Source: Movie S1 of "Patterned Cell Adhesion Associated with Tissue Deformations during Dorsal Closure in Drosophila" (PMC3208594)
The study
The authors examine the adhesion protein DE-Cadherin in living Drosophila embryos during dorsal closure, a stage involving two epithelia, the amnioserosa and the epidermis, on the dorsal side. They incubate live embryos with antibodies, which requires removing the vitelline membrane by hand.

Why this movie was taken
It accompanies the description of the culture method and of cell behaviour. The embryo expresses Ubi-DE-CadherinGFP (green), which marks cell outlines. No antibody or mutation is mentioned for it. According to the methods, such embryos were dechorionated and devitellinized at stage 13, placed in insect medium and imaged by confocal microscopy every 2 min, with about 50 z-sections 1 µm apart. Single panel, 104 frames; no clock or scale bar is visible in the frames supplied. The text also cites this movie for epidermal cells followed in a time-lapse, so the exact imaging set-up is slightly unsure.

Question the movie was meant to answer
How does an embryo taken out of its vitelline membrane develop in culture, and what happens to its cells' shapes and contacts over time?

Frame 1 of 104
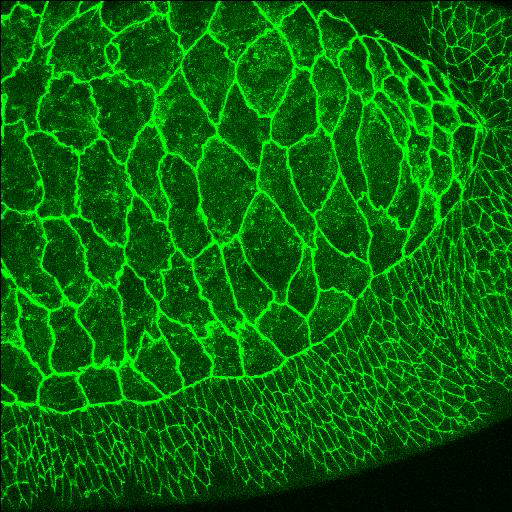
Dorsal closure is under way in this embryo but still far from finished. A broad sheet of amnioserosa covers the dorsal opening, and the epidermis wraps around it, meeting at one corner (canthus) beyond a cluster of small amnioserosa cells. DE-Cadherin joins cells at their adherens junctions and links, through catenins, to actomyosin, so the GFP fusion reports both cell outlines and where adhesion is concentrated.

From other work, closure is driven by amnioserosa cells that pulse, shrink apically and sometimes delaminate, by an actomyosin cable in the leading-edge epidermis, and by zippering of the epidermal flanks at the canthi. The movie tests whether this continues without the vitelline membrane.

The amnioserosa cells are still large, and many of their junctions are wavy, which suggests those contacts are longer than tension can pull straight. One tiny rounded outline between large neighbours is probably a cell leaving the sheet, though a single frame cannot show that. The tissue boundary is continuous and smoothly curved, consistent with tension along it, and the flanking epidermal cells are already stretched toward the dorsal midline. Both sheets look intact, with no obvious tear from the hand peeling.

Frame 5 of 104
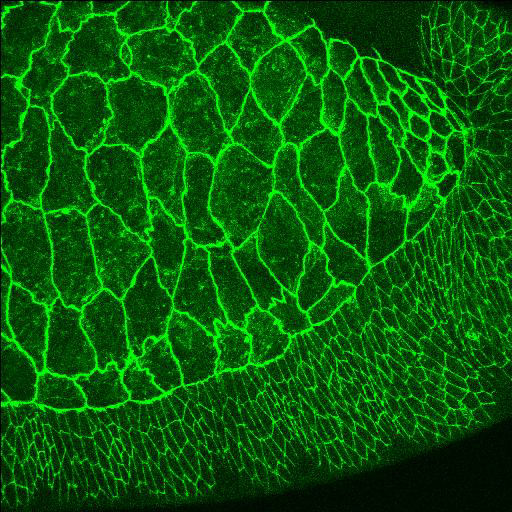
The amnioserosa cells are pulsing, so their apices contract and relax out of step with their neighbours even without the vitelline membrane. Several central cells with crumpled junctions round up and pull smooth, while others shrink and their contacts buckle, some within one frame (about 2 min if the stated interval applies). This refines my first note: waviness marks a passing mechanical state, probably when junction length adjusts more slowly than apical area. DE-Cadherin contacts stay continuous throughout, so adhesion tolerates the repeated folding. In other work, transient medial actomyosin drives these pulses; myosin is not visible here.

The visible canthus moves steadily inward as nearby amnioserosa cells narrow, and the adjoining epidermal cells converge on it. Along the flank, the tissue boundary has become scalloped, notched inward beside a shrinking amnioserosa cell, probably by local pulling. The tiny suspected delaminating cell persists as a slimmer lens, so its exit remains unproven.

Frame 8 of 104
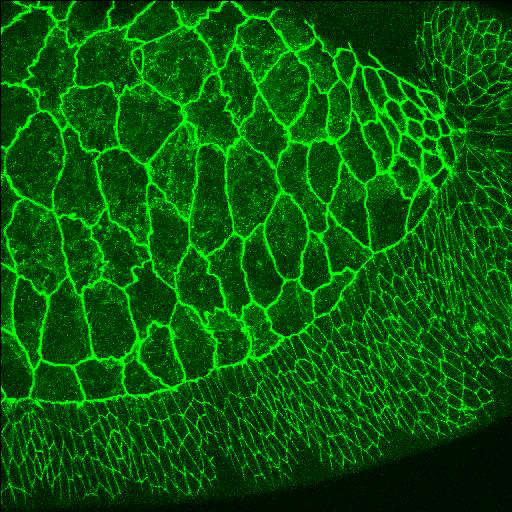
The amnioserosa cells are completing reversible pulses, with neighbours exchanging apical area while the sheet stays joined. A large central cell that was smooth and rounded has shrunk and its contacts now buckle, while the cell beside it, previously drawn in, has swollen and pulled its own contacts smooth. One nearby contact crumples, straightens, crumples and straightens again within three frames, so folding is quickly undone. This supports the idea that membrane and DE-Cadherin are kept as slack rather than removed at each contraction.

Not every contact recovers: one between large cells has shortened to a bright near-point. DE-Cadherin may be concentrating there as the contact shrinks, but no neighbour exchange is visible.

Along the flank, crumpled marginal cells have re-expanded and the scalloped boundary is smoother, so that notching was transient, as expected if it follows local amnioserosa pulls. Under these fluctuations the sheet is losing length at its end: the canthus now lies about 8% nearer to the lens-shaped cell than three frames ago, a net gain that no single pulse explains. The lens-shaped cell has not shrunk, so its delamination looks less imminent than I suggested.

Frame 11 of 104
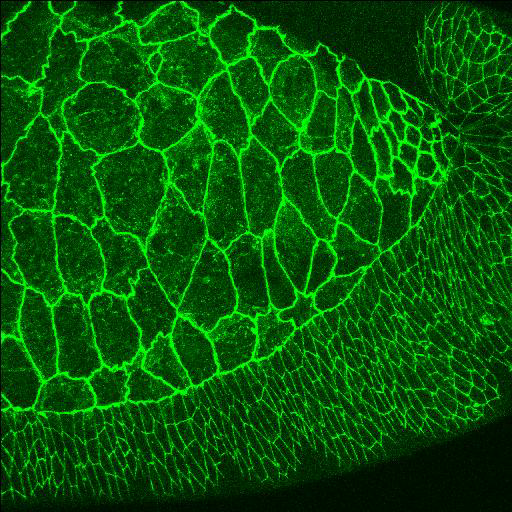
The amnioserosa cells keep pulsing, some so fast that one-frame sampling barely resolves them. A cell toward the middle of the sheet swells, contracts and swells again in three frames. At the stated 2 min interval that looks like a cycle of about 4 min, but alternate-frame swings are the fastest this sampling can show, so the true cycle could be shorter. Intact embryos show 1.5–6 min (PMC4656187), so removing the membrane has not obviously slowed the pulses.

A marginal cell contracts more progressively, collapsing from a broad apex to a small star whose corners stay attached to its neighbours. The leading edge beside it is not deeply notched, probably because the epidermal boundary is stiff or adjoining cells yield. Nearby cells lengthen or narrow, while others upslope expand.

At least one very short central contact has lengthened again, so such shortening need not lead to neighbour exchange. At the canthus, the small cells bunch and their contacts buckle as it moves in by about another 8% of its distance to the lens-shaped cell. Farther along, the leading edge moves outward, but deeper flank epidermis, the amnioserosa beside it and the opposite epidermis near the canthus shift the same way. That part of the embryo has probably rolled slightly, rather than the edge losing ground. The lens-shaped cell rounds and narrows without shrinking away.

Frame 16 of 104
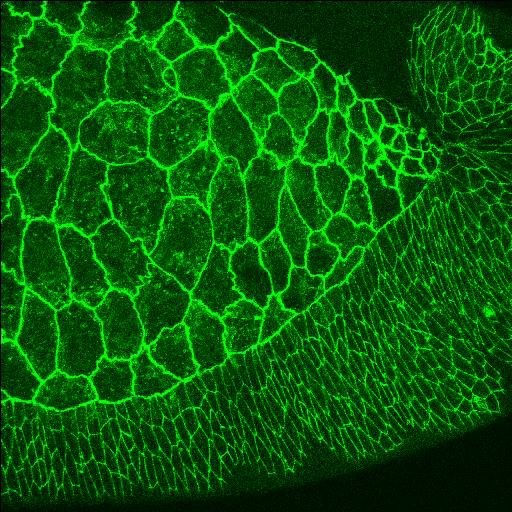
The amnioserosa keeps shortening, mostly because the canthus and the opposite side move in, while the near leading edge only regains ground. The near edge returns roughly to where it stood before the outward shift, and the amnioserosa farther up the sheet moves toward it. The lens-shaped cell ends about 7% closer to both that edge and the canthus. Opposite movements like these are hard to explain by rolling alone, so the cells between them have shortened overall.

Nearest the canthus, several larger cells end smaller and the small cells crowd together. On the side facing the opposite flank their outlines are now partly missing, probably because the curved tissue there has slipped below the imaged depth, so how tightly the knot has packed is uncertain. Farther away, two big rounded central cells lose their smooth outlines and regain them, so pulsing there remains largely reversible.

The star-shaped marginal cell has also re-expanded while its neighbour toward the canthus narrowed to a strip, so its collapse was a deep pulse rather than an exit. The suspected delaminating cell fluctuates but ends as a smaller, rounder ring. That revives delamination as a possibility, though it is still present.

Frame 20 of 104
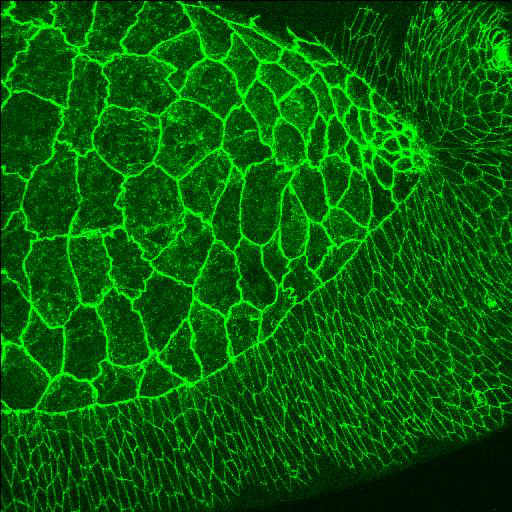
The amnioserosa has apparently lost its first cell: the tiny ring between large neighbours narrowed, became a small angular loop, and in the current frame is gone. Its neighbours now meet at a sharply kinked contact with no gap, so adhesion is remade as the apex closes. This strongly supports the delamination I suspected, although the cell's basal exit is not visible and its absence must persist.

Around it, pulsing continues. A central cell contracts so that the contact with its neighbour buckles, re-expands, flattens, then rounds up again, now with streaks of DE-Cadherin across its apex, probably membrane folds or cadherin caught in medial actomyosin. One deeper contact has spread into a broad band for several frames, probably overlapping or tilted membrane seen in projection.

The corner moves inward, while the near flank makes little net advance. Within a single frame, opposite epidermis, the missing outlines of the canthus cells and a DE-Cadherin-rich whorl of epidermis beyond the corner all appear together. That must be deeper tissue coming into the imaged depth, so the brighter, denser knot cannot be read as sudden compaction. Concentric cells around the whorl's centre suggest an opening or invagination, possibly a spiracle, which would make this the posterior end.

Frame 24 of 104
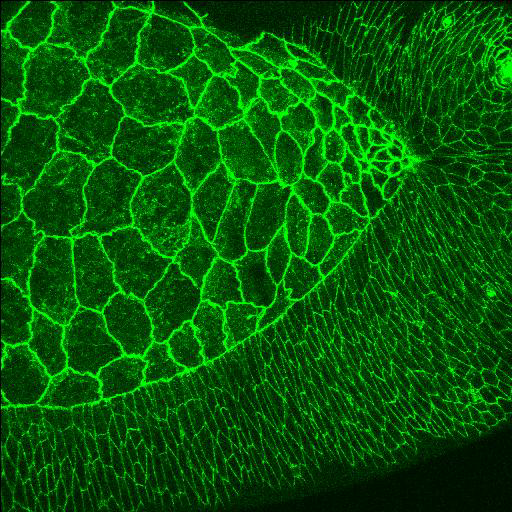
Closure is now advancing from both sides. The near leading edge moves toward the midline, while the opposite epidermis and the amnioserosa beside it move the other way. A simple roll would carry both flanks in the same direction, so, unlike the sudden exposure before it, this advance of the opposite side probably reflects real convergence. The canthus also moves inward. Deeper near-flank epidermis shifts less than its leading edge, suggesting those cells are stretching.

Beside that edge, several marginal amnioserosa cells crumple and end as a row of small apices. Their contraction coincides with the advance and probably contributes, but earlier marginal collapses reversed, so this may not last.

In the central sheet, one large rounded cell narrows to a small polygon as its neighbour toward the canthus expands, again trading area. The kinked contact at the apparent delamination site straightens with no apex returning, strengthening that interpretation. The broad DE-Cadherin band sharpens to a line, consistent with temporarily folded or tilted membrane.

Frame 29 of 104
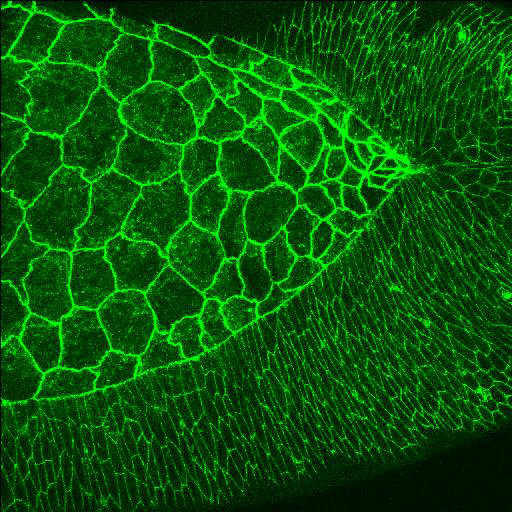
Convergence of the two flanks continues and now narrows the amnioserosa most strongly at the canthus. The opposite leading edge and nearby amnioserosa move toward the midline while the near edge advances slightly against them, so rolling alone cannot account for the narrowing, though it may exaggerate the opposite side's movement. The small cells in the knot flatten into spindles aimed at the corner, probably squeezed by converging flanks as well as contracting themselves. This geometry would favour zippering, but the canthus itself gains little ground.

Landmarks in the epidermis beyond the canthus shift away from it, so that tissue is probably stretching, unless the embryo's end is tilting.

The near-flank marginal amnioserosa cells still fluctuate, yet their row stays small, so that contraction has lasted longer than I feared. Farther in, pulsing remains reciprocal: an oval cell shrinks to a small polygon as its neighbour broadens, and another small central cell swells and rounds. DE-Cadherin streaks cross one central apex, then fade as its outline shrinks and rounds again, consistent with transient folds or medial clusters.

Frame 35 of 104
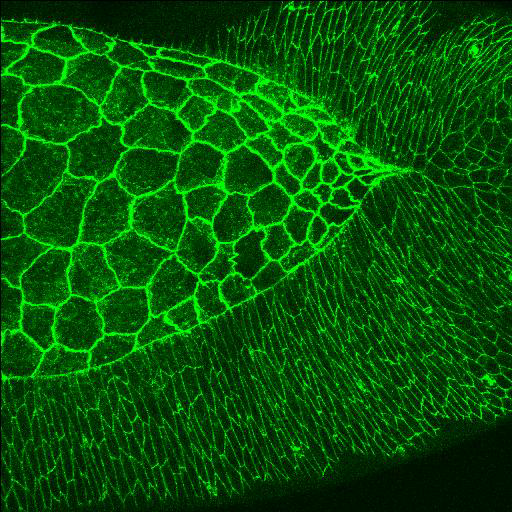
Closure is now making clear progress on both flanks. The near leading edge advances well toward the midline, mostly in the second half of the interval, while the opposite edge moves in to meet it and comes into view as a smooth boundary. Deeper near-flank epidermis follows less far, so those cells are probably still stretching. The canthus, which had gained little, also moves inward as its small cells draw into a sharper point. Zippering may contribute, but no new epidermal seam is resolved.

Pulsing continues within the shrinking sheet. A small central cell swells into a dome as its neighbour toward the canthus crumples, then that neighbour rebounds, and both end rounded. Their shared DE-Cadherin contact thickens, perhaps through folding or tilt.

Away from the canthus, several formerly wavy contacts now run straight, suggesting that slack is being taken up or tension is rising. It is not a uniform change: near the flank, a contact beside a contracted cell buckles into a tight zigzag without breaking.

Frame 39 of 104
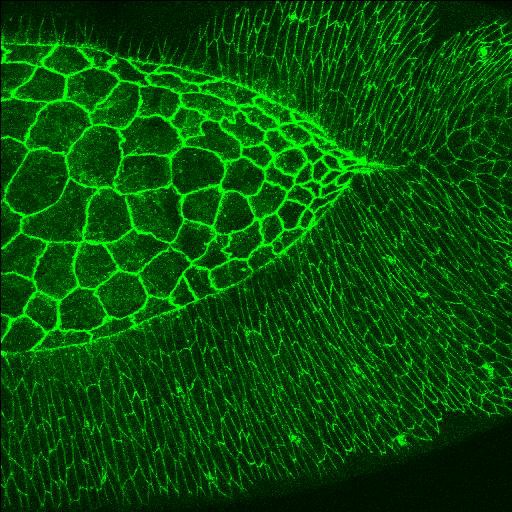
Closure has sped up and is now nearly symmetrical: across the widest amnioserosa in view, the opening narrows by roughly an eighth, with both leading edges advancing frame by frame by similar amounts. Such matched, opposite movements leave little role for rolling. Deeper near-flank epidermis follows, but less far than its edge, consistent with continued stretching.

At the canthus, the last small amnioserosa cells retreat inward, leaving a short DE-Cadherin-rich line between the epidermal flanks. This is the best sign of zippering so far, probably a new seam, though compressed amnioserosa cell ends could still lie within it.

Amnioserosa pulsing continues during this faster advance. Two adjoining cells trade area back and forth, one rounding as the other shrinks. Beside the opposite flank, a fairly straight contact buckles deeply within two frames, while the near-flank zigzag loosens, tightens and remains. Some contacts therefore still hold slack, so the straightening I noted does not mean slack has been used up across the sheet.

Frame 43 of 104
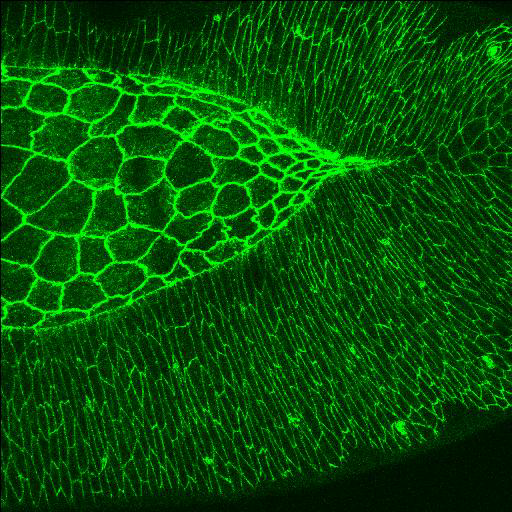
Closure keeps its fast, symmetrical pace, and zippering now looks real. Both leading edges advance steadily by similar amounts, narrowing the widest visible amnioserosa by about 15%. At the canthus, amnioserosa cells are squeezed into slivers and the open corner retreats, while the outer end of the DE-Cadherin-rich line moves much less. The line therefore lengthens, as expected if the epidermal flanks are joining behind the corner, although compressed amnioserosa may still contribute to it.

Along the opposite flank, marginal amnioserosa cells flatten into strips parallel to the edge, crowding their DE-Cadherin contacts together. Deeper near-flank epidermis follows substantially but still lags its edge, so the cells continue to stretch.

Pulsing persists. The deeply buckled contact beside the opposite flank is smoothed within two frames as an adjoining cell swells into an oval and its neighbour shrinks. The near-flank zigzag opens partly, then refolds tightly, suggesting that slack remains locally, probably because apical area falls faster than junctional membrane is removed.

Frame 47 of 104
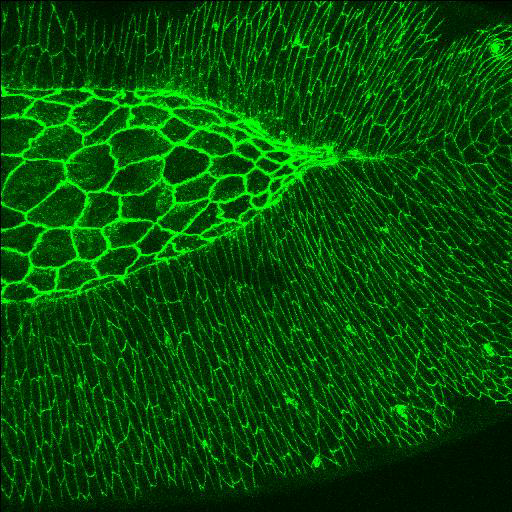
Closure holds its fast pace rather than speeding up: both leading edges converge almost equally, and the widest visible amnioserosa narrows by nearly a fifth at about the same absolute speed as before. The near-flank epidermis follows substantially even far from its edge, and more lateral tissue slides into view, so the whole flank is being drawn dorsally rather than only stretching at its front.

Zippering gains support: the open corner retreats, leaving a longer, thinner and dimmer DE-Cadherin line with epidermal cells meeting on both sides. The strongest signal stays with the crowded corner, suggesting that much of the earlier brightness came from compressed amnioserosa contacts.

Away from the corner, several amnioserosa cells become longer along the opening than across it, and near-flank marginal cells also flatten into strips. Pulsing persists beneath this trend: one large central cell broadens, then rounds as its contact with a neighbour buckles. Near the flank, one zigzag straightens as adjoining cells become oblique strips, while the next stays folded and only partly opens. Slack is therefore relieved contact by contact.

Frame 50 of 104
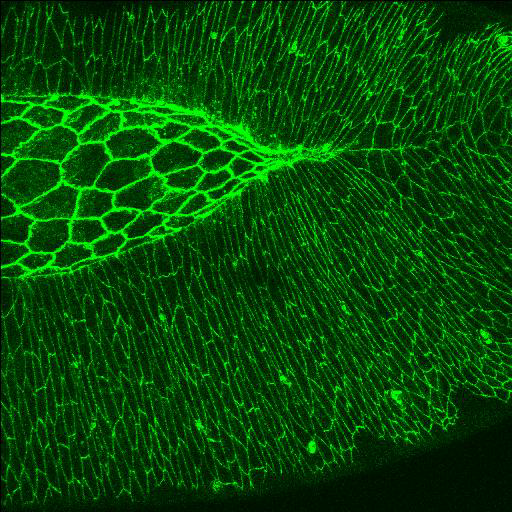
Zippering now leaves a recognisable seam. The open corner retreats further into the amnioserosa, and behind it a thin, straight DE-Cadherin line separates epidermal cells from the two flanks. Beside its older part, several epidermal cells look broader and more polygonal than the slender cells near the open corner, perhaps because leading-edge tension relaxes once the flanks meet. The brighter stretch nearer the corner probably still contains compressed amnioserosa contacts.

The opening narrows by roughly another sixth, but the near edge advances more than twice as far as the opposite one. Slight rolling or drift could exaggerate that difference, though not the narrowing itself. Deep near-flank epidermis again follows with some lag.

Amnioserosa cells still pulse: a central cell swells into a smooth dome, then flattens along the opening while its neighbour, whose shared contacts had buckled, becomes rounded and smooth. Near the flank, the persistent zigzag finally opens as its cells are squeezed into narrow strips, while another fold remains, so slack is still being relieved locally.

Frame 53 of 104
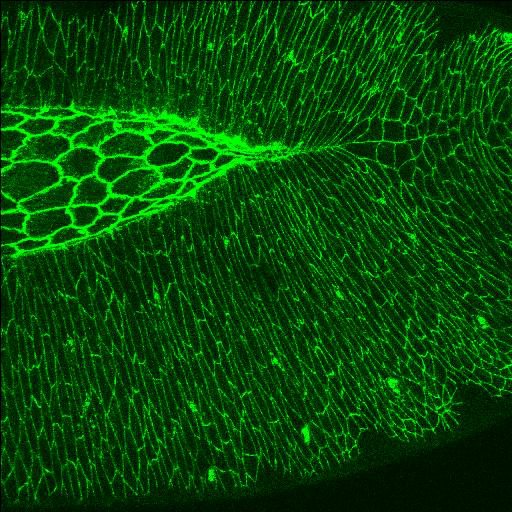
Epidermal cells relax as they join the seam. Beside its older part, broad polygonal cells are now clearer and more numerous on both flanks, while cells near the open corner remain slender and aimed at it. This strengthens the idea that leading-edge tension falls after fusion. The corner retreats, and the bright DE-Cadherin stretch behind it shortens from its outer end, leaving a thin epidermal line. Compressed amnioserosa there is probably being internalised or cleared, though its fate below the surface is not visible.

The opening narrows by nearly another fifth, the near edge again advancing about twice as far as the opposite one. Deeper epidermis follows on both sides.

Amnioserosa cells flatten between the flanks but still trade area: a large central cell shrinks to a small polygon as its neighbour away from the canthus bulges into it. Small near-flank contacts buckle again, so apical contraction continues to create local slack.

As the flank is drawn dorsally, a rosette of lateral epidermal cells comes into view from the curved margin. It arrives largely as it now looks, so these frames do not show it forming; it may surround a small opening, perhaps a closing tracheal pit.

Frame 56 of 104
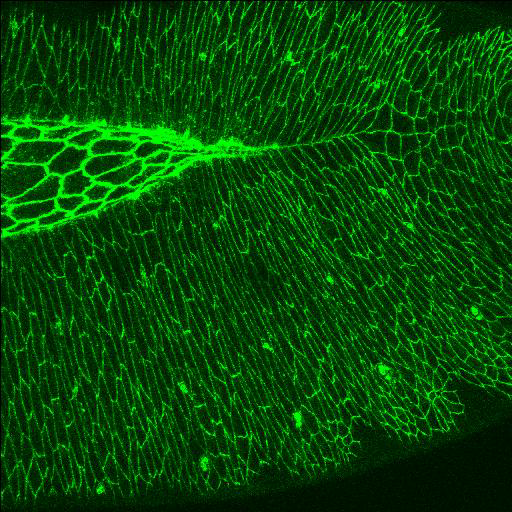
Zippering quickens, and sealing at the corner now outruns clearance of the compressed amnioserosa. The open corner retreats much farther than the surrounding tissue drifts in the same direction, while the outer end of the DE-Cadherin-rich stretch follows about half as far. That stretch therefore lengthens again, so the shortening I noted last time was not a steady trend. Behind it, the thin seam grows, and epidermal cells flanking part of it look less tightly bunched, consistent with gradual relaxation after joining.

The opening narrows by roughly another fifth, with the near edge still moving farther than the opposite one; a little of this comes from the tapered sheet sliding lengthwise. Deeper near-flank epidermis follows with some lag.

Amnioserosa cells are increasingly shaped by the closing flanks. An oval cell near the corner flattens into a small sliver as a cell beside it draws out along the opening, while a central cell rounds and then turns angular, so fluctuations continue. The lateral rosette persists without visibly opening, and a second, less regular one emerges at the margin in the neighbouring stretch of flank. Such repetition would fit one structure per segment.

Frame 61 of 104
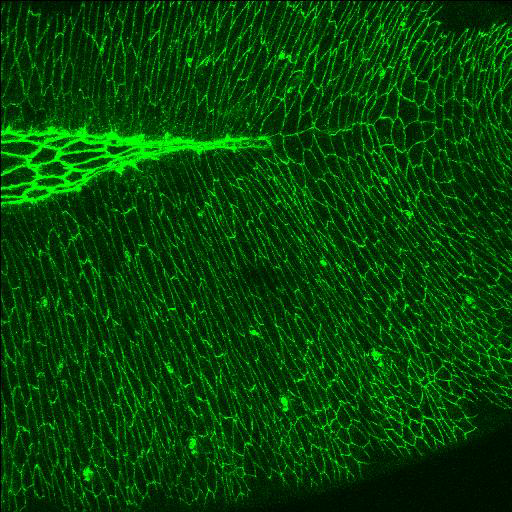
The flanks are now drawn together faster than the join behind them is completed. The opening narrows by more than a third, partly because the tapered sheet slides lengthwise, and the near edge again moves farther than the opposite one. The open corner retreats well beyond this drift, but the outer end of the DE-Cadherin-rich stretch moves little more than the surrounding tissue. That stretch is longer and in places resolves into two parallel lines with a blunt end. It probably holds squeezed amnioserosa between apposed leading edges, so my earlier notes overstated how directly corner retreat measures epidermal fusion.

Behind it, the straight seam becomes jagged as flanking cells broaden and their corners pull it from side to side. This supports loss of leading-edge tension after joining.

Amnioserosa cells flatten along the opening. One small cell near the corner rounds up, then shrinks within a frame, so fluctuations persist even here. The lateral rosette remains closed.

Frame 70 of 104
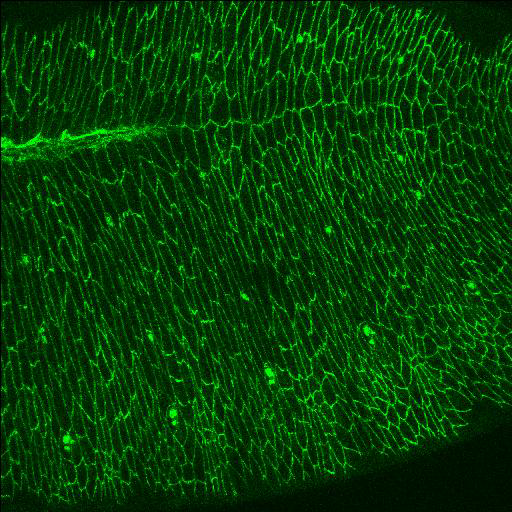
The amnioserosa has all but lost its apical surface within the field, and epidermal joining now catches up with the converging flanks. The opening narrows by about two-thirds, its cells going from polygons to stacked strips and then to a dense band with no apices resolved. The near edge moves much farther, but opposite epidermis beyond the closing corner shifts the same way, so slight rolling clouds each flank's share.

Clearance comes mostly later: the outer end of the DE-Cadherin-rich stretch retreats rapidly, against a small opposite drift of nearby epidermis, leaving a thin seam. The remaining band then dims and turns grainy, especially on its near-flank side. The amnioserosa is probably sinking beneath the joining epidermis, perhaps while DE-Cadherin is internalised; greater depth alone could also weaken the signal.

Along the new seam, formerly slender near-flank cells broaden and the line zigzags, so relaxation follows joining cell by cell. Closure beyond the field is unknown.

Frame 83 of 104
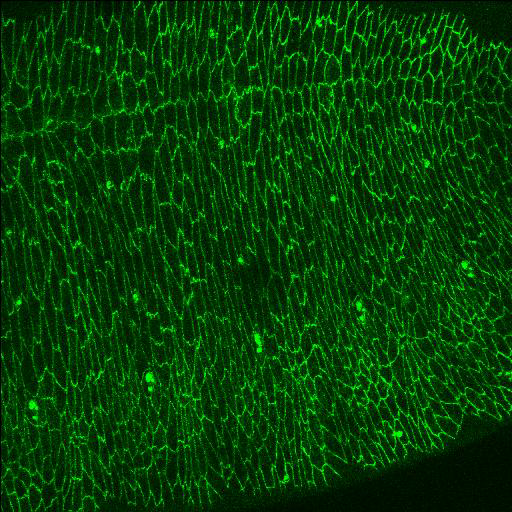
The two flanks have now joined along essentially the whole seam in view. The DE-Cadherin-rich remnant dims and brightens before shortening rapidly, so depth or focus probably affects its intensity. Its retreat is persistent, however, and only a slightly blurred seam remains at its former position. The amnioserosa has probably sunk beneath the epidermis, but its fate there is unseen.

The leading-edge epidermal cells relax soon after joining. The newly sealed near-flank row changes from long, tapered cells to shorter blocks, losing roughly 15–30% of its dorsoventral length where contacts can be followed, while the cells just behind keep nearly the same length. Their rear contacts line up parallel to the seam, which turns jagged, and a similar row borders it opposite. This fits loss of cable tension and anisotropic stretch, though active contraction along the cells' length could contribute.

As that row shortens, near-flank epidermis still moves dorsally. Shared movement of both flanks suggests some roll, so its displacement overstates convergence.

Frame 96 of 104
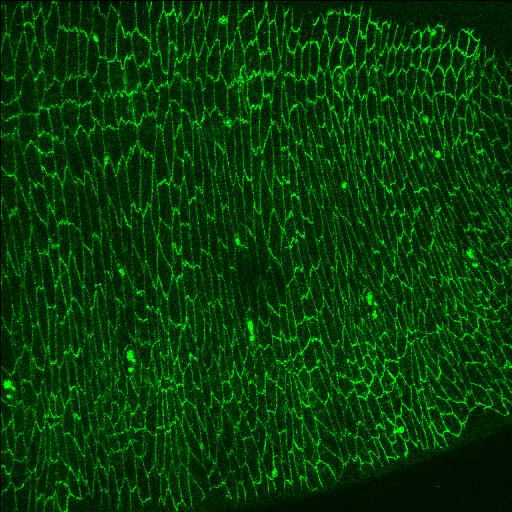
Closure is finishing: the last-sealed part of the seam matures from a join into an ordinary epithelial boundary. There, the blurred line and leftover DE-Cadherin resolve first into one sharp contact, which then becomes scalloped as the cells on each side form distinct corners. Residual amnioserosa or overlapping leading edges have probably cleared from the surface, although a focus shift could contribute to the sharpening.

The short, block-shaped cells bordering the seam now run as two nearly continuous rows, with little further shortening where they had already formed. Their relaxation has therefore largely reached a plateau, while the epidermis behind remains strongly elongated dorsoventrally.

Both flanks keep shifting the same way, so roll persists, but the near flank moves somewhat more, indicating a little residual convergence. Most repeated DE-Cadherin-rich clusters in the lateral epidermis separate along the body axis, by about 4–14%, but the pair nearest the end of the embryo does not. The lateral sheet as a whole lengthens by about 9% and the tissue near the seam by about 5%. The tissue is probably lengthening along the body, although changing curvature in projection could explain part of this.

